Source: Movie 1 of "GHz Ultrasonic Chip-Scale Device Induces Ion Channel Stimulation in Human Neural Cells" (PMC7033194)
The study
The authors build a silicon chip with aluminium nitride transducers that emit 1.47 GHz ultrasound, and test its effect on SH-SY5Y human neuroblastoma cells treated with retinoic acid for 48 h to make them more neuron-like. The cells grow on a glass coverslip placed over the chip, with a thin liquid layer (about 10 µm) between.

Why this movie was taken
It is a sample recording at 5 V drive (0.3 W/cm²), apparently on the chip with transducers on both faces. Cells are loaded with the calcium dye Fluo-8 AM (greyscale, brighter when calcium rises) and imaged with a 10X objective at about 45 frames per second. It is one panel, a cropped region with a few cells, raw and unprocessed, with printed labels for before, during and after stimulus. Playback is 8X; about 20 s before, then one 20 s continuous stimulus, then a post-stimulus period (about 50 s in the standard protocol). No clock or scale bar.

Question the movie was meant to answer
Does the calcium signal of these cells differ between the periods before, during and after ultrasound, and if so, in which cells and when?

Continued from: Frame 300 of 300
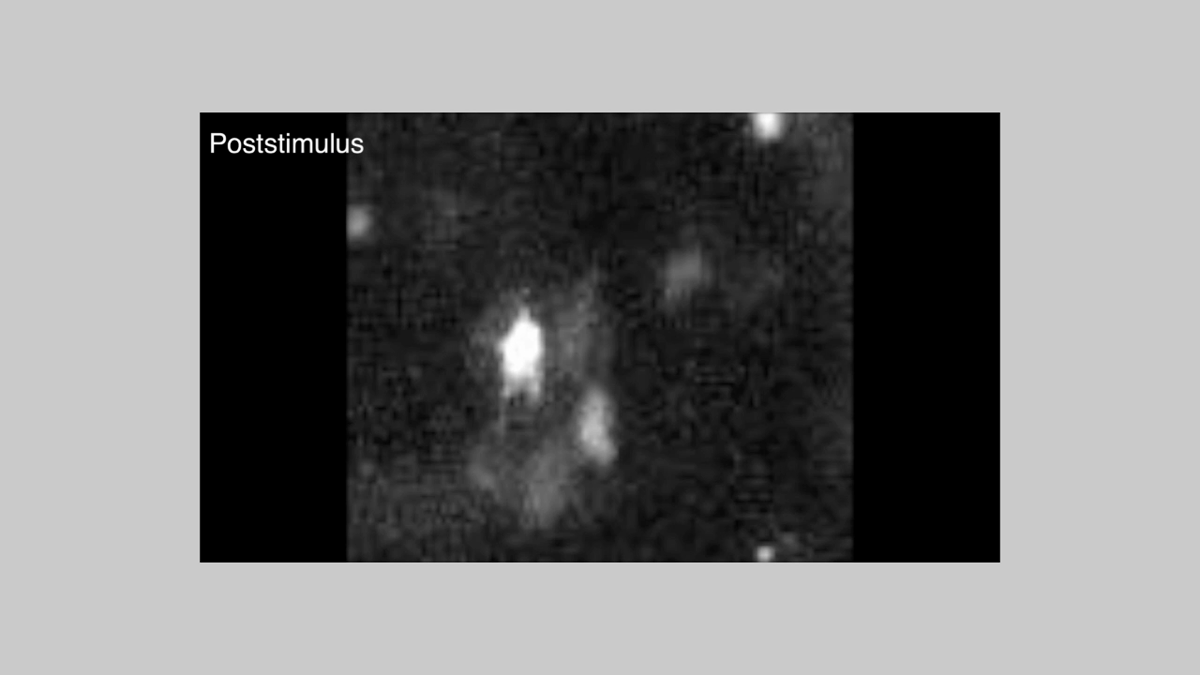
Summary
Retinoic-acid-treated SH-SY5Y cells normally keep cytosolic calcium low by pumping it into the endoplasmic reticulum and out across the plasma membrane. Fluo-8 brightens when entry or store release outpaces that removal. Assuming a 20 s baseline, each frame is about 0.27 s; without a clock, times are approximate and could be about a fifth longer.

From 0 to 20 s (frames 1–73) no cell clearly fired, but one cell of the separate pair lost about a quarter of its signal (frames 10–33), perhaps clearing a spontaneous rise. Under the stimulus marker (frames 73–97) the cells stayed near baseline. Near frames 105–108 (about 29 s) two separate cells began rising within about a second of each other: a faint isolated cell abruptly and in two steps, the lowest flattened cell slowly. The isolated cell peaked near frame 140 and had nearly cleared by 174 (about 47 s). The lowest cell peaked near frame 156 (about 42 s), kept a third of its rise at frame 212, and recovered around frame 250 (about 67 s). Its compact neighbour crept up, began rising near frame 200, turned steep near 216 and clipped by about frame 231 (about 62 s). The rise then spread over about 3 s along the elongated structure above. The compact cell was still clearing at frame 300 (about 81 s). There was a local spread, but no general wave.

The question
Partly. Signals differ between labelled periods: no cell clearly rose before (frames 1–73) or during the marker (73–97), whereas the isolated, lowest and compact cells, with the elongated structure, rose under the post-stimulus label. The pair showed no clear response, and the angular cell cannot be read.

The marker appears for only about 7 s, not the stated 20 s. If ultrasound ran for 20 s from the marker, it ended near frame 147, so the first two rises began during exposure and only the compact cell's steep rise came afterwards. In the companion recordings, one cell at 2 V makes a similar late rise (about frames 185–215), whereas with gentamicin, which can block mechanosensitive channels, the cells only fade. That fits a mechanosensitive contribution, but each is one small field. The movie permits a delayed, cell-specific effect but cannot establish cause without an unstimulated control or repeats.

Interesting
1. The compact cell's rise spreads into the elongated structure but not into the touching lowest cell, which is still recovering. Refractory stores, selective coupling or one cell with a long process could explain this. Confidence is high in the order, low in the mechanism. Gap-junction or purinergic blockers, a membrane stain and long unstimulated recordings would test it.

2. Two cells that do not touch start rising within about a second of each other, yet with different shapes: one abrupt and stepwise, one slow and accelerating. A shared trigger with different calcium routes is possible, as is chance. The timing is fairly certain; the routes are guesses. Repeated stimuli, sham trials, calcium-free medium, and IP3-receptor, ryanodine-receptor and calcium-channel blockers would separate these.

3. The angular cell stays saturated throughout, which could mean calcium overload, a different cell state or heavy dye loading. The persistence is certain, the cause unknown. A ratiometric dye, a viability stain and ionomycin/EGTA calibration would distinguish these.

